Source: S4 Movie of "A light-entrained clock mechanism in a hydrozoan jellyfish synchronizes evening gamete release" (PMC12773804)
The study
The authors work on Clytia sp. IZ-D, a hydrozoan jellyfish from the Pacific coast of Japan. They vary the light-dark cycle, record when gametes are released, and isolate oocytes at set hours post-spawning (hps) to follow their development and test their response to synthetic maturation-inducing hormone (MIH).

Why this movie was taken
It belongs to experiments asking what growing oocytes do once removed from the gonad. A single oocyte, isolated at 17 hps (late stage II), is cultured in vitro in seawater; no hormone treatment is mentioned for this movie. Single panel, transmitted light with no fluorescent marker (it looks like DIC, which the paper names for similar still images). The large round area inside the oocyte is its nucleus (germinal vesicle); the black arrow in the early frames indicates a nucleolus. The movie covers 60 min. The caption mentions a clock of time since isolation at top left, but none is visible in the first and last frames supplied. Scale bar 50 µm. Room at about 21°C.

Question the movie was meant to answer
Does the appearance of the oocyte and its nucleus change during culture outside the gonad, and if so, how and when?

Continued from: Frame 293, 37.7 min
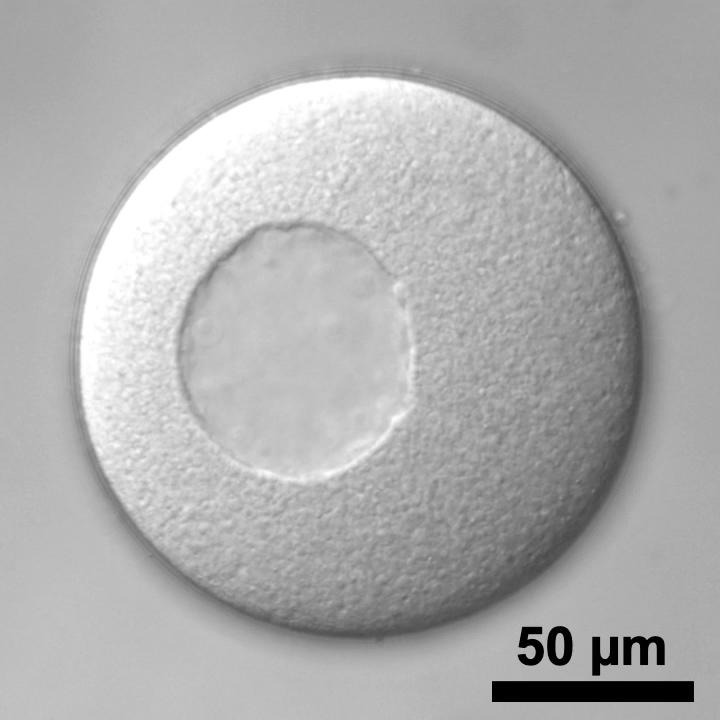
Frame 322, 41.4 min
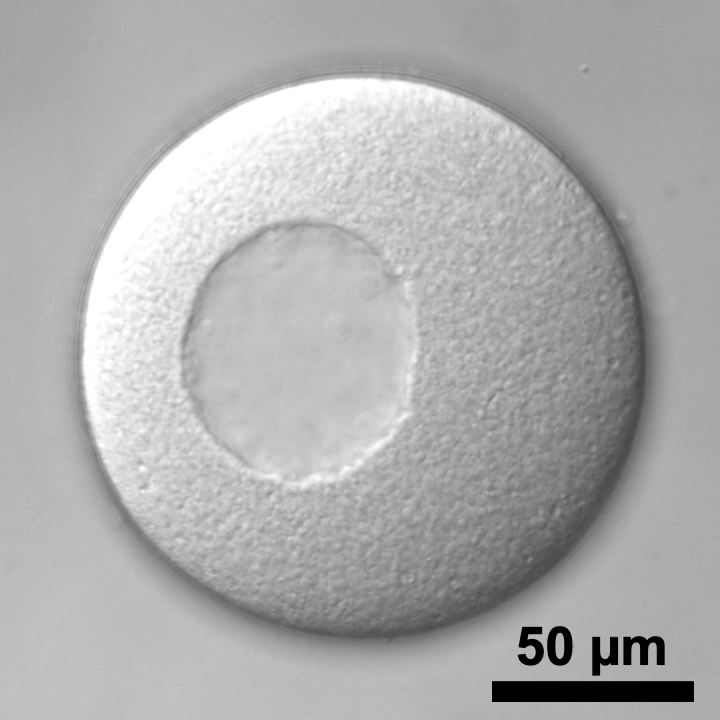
The oocyte still keeps its germinal vesicle closed to cytoplasmic granules, so breakdown has not begun, but the envelope's distortion has moved to new places. The side facing the nearest cell surface loses its angular peak after about 39 minutes and becomes a smoother arc. Meanwhile, the notch toward the bulk of the cytoplasm deepens into a clear inward step by about 39 minutes and stays, and the lower edge becomes finely scalloped. This notch had only become shallower at 37.7 minutes, and its persistence since about 36 minutes makes it more lasting than most earlier bends. Local lamina weakening or cytoplasm pushing on a slack envelope could explain it; nuclear size barely changes, so volume loss is not evident.

The nucleoplasm now looks more uniform, with only faint nucleolar outlines where several were distinct at the start. The arrowed nucleolus of the early frames is reduced to a small spot. Because granules and envelope remain sharp, gradual nucleolar disassembly is the likelier reading. In C. hemisphaerica, oocytes lose their visible nucleolus as they pass from stage II to full-grown stage III, while still arrested (PMC7290932), so this fits completion of growth rather than resumption of meiosis.

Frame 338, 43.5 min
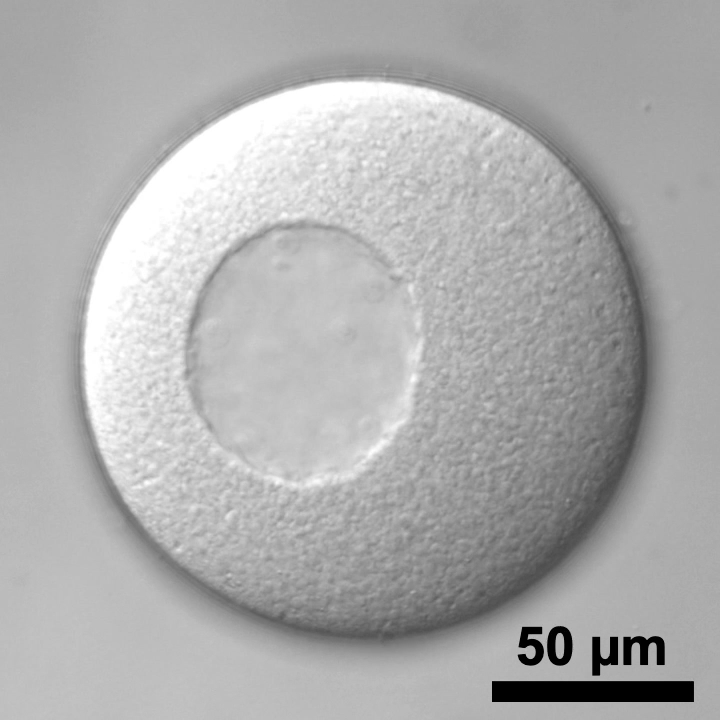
The oocyte still holds its germinal vesicle intact, and several nucleoli show faint outlines again. These appear near the upper envelope, beside the notch facing the bulk of the cytoplasm, and along the side nearest the cell surface, while the central one can still be followed as a small spot. Their flicker from one view to the next is probably a matter of focal level, but it is small against the overall decline: the nucleoplasm as a whole is no less uniform than at 41.4 minutes, and the outlines stay much fainter than at the start. A slow loss of nucleolar material therefore remains the likelier trend.

The notch becomes shallower by the next view, but a small step remains at the same place through 43.5 minutes, and the scalloping of the lower edge softens. A lasting local weakness in the lamina could explain a bend that keeps its position while changing depth. The nucleus keeps its size and cytoplasmic granules stay outside, so neither shrinkage nor breakdown is evident.

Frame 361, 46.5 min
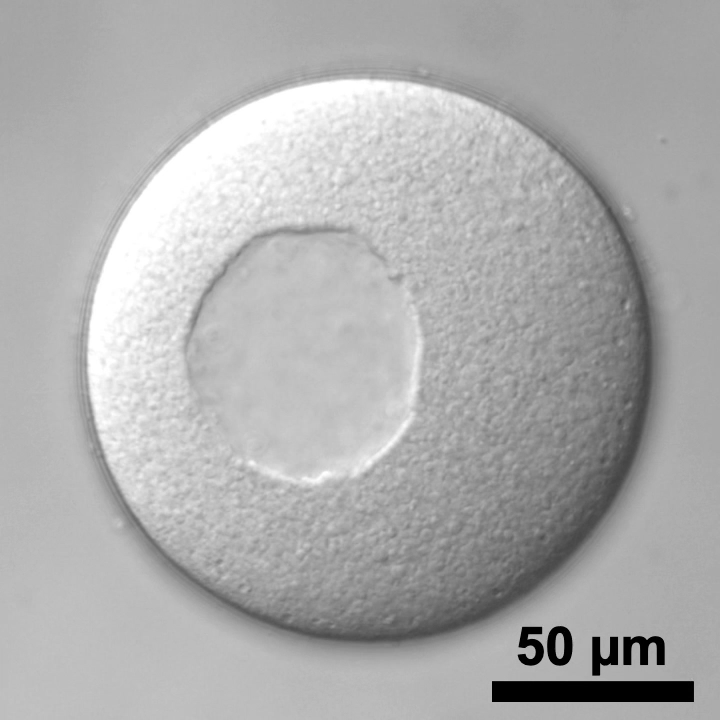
The oocyte still keeps its germinal vesicle closed to cytoplasmic granules, but the envelope is now more widely distorted. Its upper edge flattens by about 44 minutes and stays flat, and by 46.5 minutes the straight stretch is longer, ends in a blunt corner and meets a straighter, finely wrinkled flank facing the nearest cell surface. The notch toward the bulk of the cytoplasm persists. The germinal vesicle is about 2–3% shorter across the flattened side and about as wide as before, too small a change to show volume loss. An envelope slackened by lamina weakening could buckle this way, but so could a pliable one under pressure from the cytoplasm.

The upper, central and cell-surface-side nucleoli can be followed until about 46 minutes, then weaken in the last view, the central one to a vague dark spot. The cell's outline widens by 1–2 µm in that same view, which suggests a step in focal level. It may exaggerate both this final fading and the change in nuclear shape, but not the longer decline before it.

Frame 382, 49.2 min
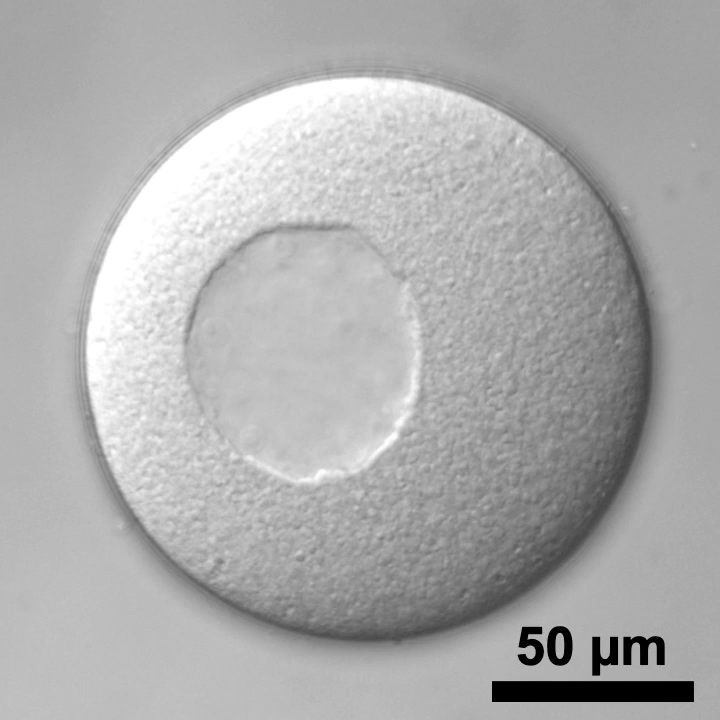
The oocyte still holds its germinal vesicle closed to cytoplasmic granules, and the envelope keeps its flattened upper stretch while wrinkling elsewhere eases. The flat stretch has now lasted about five minutes, and by about 48.5 minutes it ends in a sharper corner followed by a straight flank toward the notch. It persists through small changes in focus or cell position, so it is probably a real deformation. A slack envelope pressed by cytoplasm could settle this way, and so could one with a locally weakened lamina. The flank facing the nearest cell surface smooths into an even arc, and the notch becomes shallower, so buckling is not spreading. The nucleus does not shrink further.

Faint ring-like nucleoli reappear beside the cell-surface flank by about 47.5 minutes, and another shows near the lower edge on that side. The central nucleolus, arrowed at the start, does not regain its ring and remains a vague dark spot. Focus therefore explains part of the earlier fading, but not all of it, and gradual disassembly remains the likelier trend.

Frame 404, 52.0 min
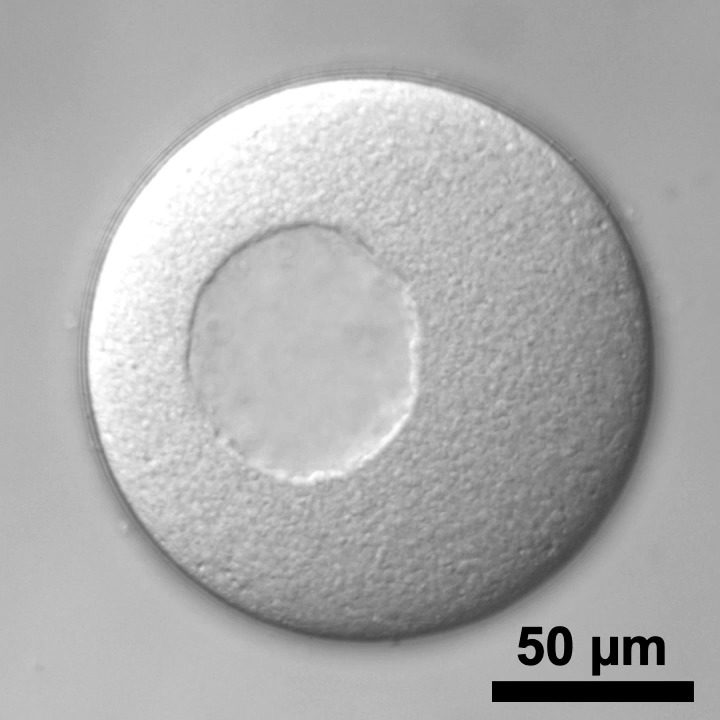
The oocyte still holds its germinal vesicle closed to cytoplasmic granules, and its most lasting envelope deformation relaxes. The flat upper stretch and its sharp corner persist until about 50 minutes, then shorten and round into an arc by about 51.5 minutes. So the flattening I took at 49.2 minutes as a slack envelope settling into shape was reversible. A pliable envelope rebounding as cytoplasmic pressure shifts would explain this.

The envelope is not simply smoothing, though: the flank leading to the notch becomes finely wrinkled, and a small step appears on the side nearest the cell surface. Local lamina weakening therefore remains possible, while the unchanged nuclear size gives no support to fluid loss.

The faint ring-like nucleoli fade further, leaving the nucleoplasm almost uniform, with a smudge where the central nucleolus was and one faint ring near the lower edge. The cytoplasmic granules stay sharp, which keeps gradual disassembly the likelier reading.

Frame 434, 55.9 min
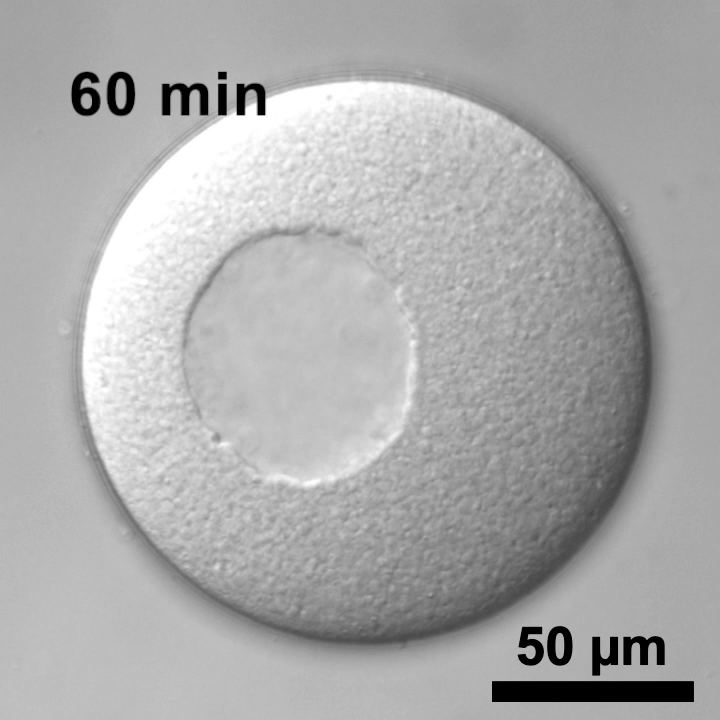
About an hour after isolation, by the movie's own mark, the oocyte has not broken down its germinal vesicle, but the envelope is buckling again. The upper arc that had relaxed by 52 minutes flattens between about 53 and 54 minutes, briefly ending in a low peak, then breaks into small scallops by 55.2 minutes. Most of the side facing the nearest cell surface becomes a smoother arc, but the step low on that side, first seen at about 52 minutes, persists, and a small step remains toward the bulk of the cytoplasm. The relaxation was therefore temporary, and recurring folds suggest a pliable, perhaps locally weakened lamina.

The germinal vesicle does not measurably shrink, and granules stay outside.

The nucleoplasm remains almost uniform, with only faint spots and one faint ring near the envelope. Distinct nucleoli have not returned, so their gradual disassembly is now well supported. In C. hemisphaerica that is a mark of the passage from growing stage II to full-grown, still-arrested stage III (PMC7290932). The nucleus, now about 17 µm off-centre, fits the same passage, so the oocyte is probably finishing growth-phase nuclear changes rather than starting to mature.

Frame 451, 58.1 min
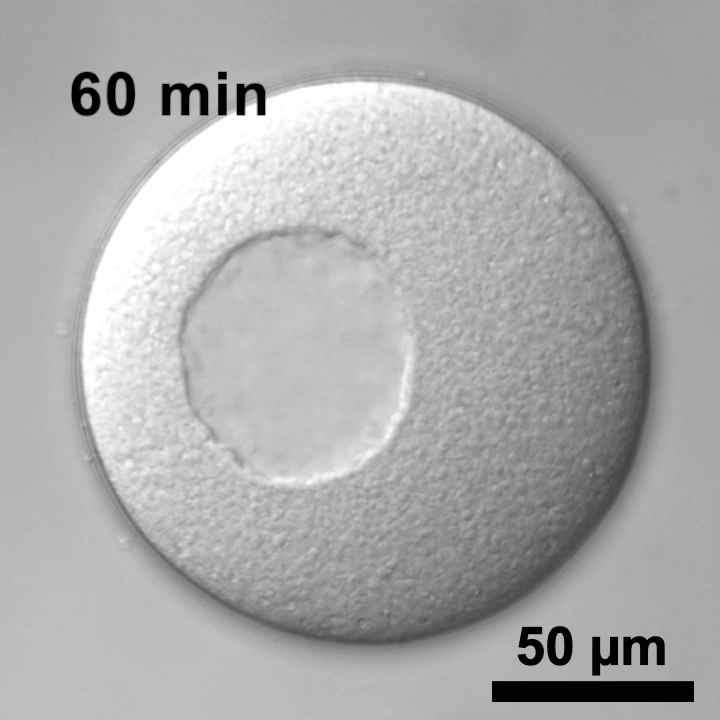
The oocyte still holds its germinal vesicle closed to cytoplasmic granules, but buckling of the envelope now extends along more of its circumference. The upper scallops draw into a small peak by about 57.3 minutes, which softens by 58.1. By then the side facing the nearest cell surface has changed from a smooth arc to flatter facets meeting at a blunt corner. Farther down that side, the step present since about 52 minutes deepens from about 57.3 minutes and becomes a ragged, short fold. The nucleus keeps its size to within 1–2%, so volume loss is not evident. A locally weakened lamina yielding to cytoplasmic forces could produce these folds, although a small focus change may contribute.

The nucleoplasm stays almost uniform, with only faint outlines near the envelope. The continued absence of distinct nucleoli fits an oocyte that has passed into a full-grown, still-arrested state; breakdown has not begun.

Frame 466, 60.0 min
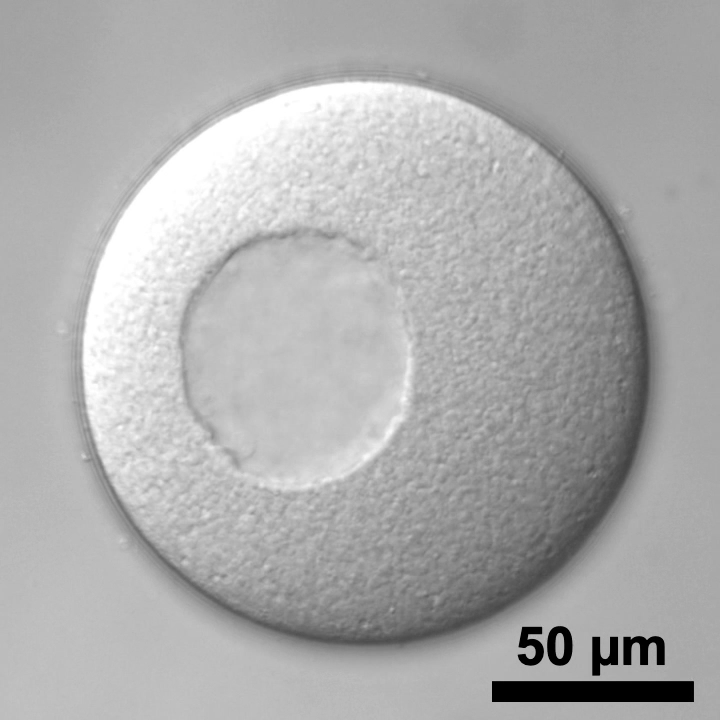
The oocyte ends the hour with its germinal vesicle intact and closed to cytoplasmic granules, but with almost no visible nucleoli and a locally crumpled envelope. The fold low on the side nearest the cell surface persists, and beside it the nucleoplasm still holds one faint ring-like body about 6 µm across, probably the last visible nucleolus. The scallops and step on the upper edge also remain. Above that fold, the facets smooth into an arc around 59 minutes, so the buckling did not keep spreading as I suggested at 58.1 minutes. Nuclear and cell sizes hold steady.

Across the hour, the loss of distinct nucleoli was gradual and the granules and envelope stayed as sharp as at the start, so disassembly is a better reading than defocus. The nucleus also ends about 17 µm off-centre, against 9 at the start. In C. hemisphaerica, loss of visible nucleoli and a nucleus near the animal pole distinguish full-grown stage III oocytes from growing stage II ones, and both precede meiotic resumption (PMC7290932). This oocyte has therefore probably gone a good part of the way from stage II to stage III without added hormone, perhaps through release from an influence of the gonad, while staying arrested. Stress in culture could alter nucleoli too, and nothing here reports chromosomes or readiness to answer MIH.

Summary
In the Clytia gonad, oocytes grow while held in prophase I. In *C. hemisphaerica*, growing stage II oocytes have several nucleolar fragments; full-grown stage III oocytes, still arrested, have no visible nucleolus and a nucleus at the future animal pole (PMC7290932). MIH released after a light cue then raises cAMP and restarts meiosis (PMC7053711). Here a late stage II oocyte, removed from the gonad with no hormone mentioned, keeps its germinal vesicle closed to cytoplasmic granules for 60 min, so breakdown never occurs.

The nucleus still changes. Its several distinct nucleoli fade gradually over the hour, leaving one faint ring and vague spots in a nearly uniform nucleoplasm. It also moves toward the nearest cell surface, mostly in the first 30 min. The envelope folds and relaxes repeatedly, more widely after about 33 min, while nuclear size stays within a few percent. The cell rounds up by about 18 min, from 145 by 141 to 139 µm, and does not grow.

Several notes considered early maturation. The better reading is that the oocyte is completing the nuclear changes of the stage II to stage III passage while still arrested. In the paper's movie of an oocyte given synthetic MIH, the nucleus starts close to the surface without distinct nucleoli. Within minutes it flattens, loses its sharp edge and fills with granules; none of that happens here.

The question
Yes, the nucleus changes during culture. Its nucleoli are lost gradually: overall contrast inside the nucleus falls by about a fifth in the first 20 min and by nearly 40% by 40 min, then little more. The arrowed nucleolus declines from about 15 min and is a vague spot by 47 min. Granules and envelope stay as sharp throughout, so defocus does not explain the trend, although it does explain some flicker between views. The nucleus also shifts off-centre. The germinal vesicle does not break down, and the cell, apart from early rounding, looks much the same.

The movie cannot show whether isolation caused the change. It follows one oocyte, sampled about once a minute, without one left in the gonad for comparison, and has no marker for nucleolar activity, chromosomes or readiness to answer MIH.

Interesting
1. The germinal vesicle moves toward the nearest cell surface. Its centre lies about 9 µm from the cell's centre at 0 min, 12 at 10 min, 14 at 20 min, 15 at 30 min and 17 at 60 min; the cytoplasm between envelope and surface narrows from about 32 to 26 µm by 30 min, then holds. It could be positioning at the animal pole. Moderately sure: five nucleoli stay in view for 30 min, shifting within the nucleus by only about 2–4 µm and not all the same way, which argues against a large roll. Test with 3D imaging and microtubule or actin inhibitors.

2. The nucleoli fade in place, without evident fusion, while the cell stays about 140 µm across. The full-grown oocyte in the MIH movie is roughly 170 µm, so these nuclear changes may not need the last growth in size. It could mean rRNA synthesis is stopping and nucleolar material is dissolving. Fairly sure of gradual loss, unsure of mechanism. Test with a fibrillarin marker, nascent-RNA labelling, and MIH given at intervals after isolation.

3. Envelope folds form and relax over one to several minutes while the nucleus stays about the same size. Cytoplasmic forces may be deforming a pliable lamina. Low to moderate confidence, because focus contributes and one view a minute cannot follow faster movement. Folding is not a reliable sign of coming breakdown: it recurs for an hour here without one. Test with labelled lamin in faster z-stacks, with and without cytoskeletal inhibitors.

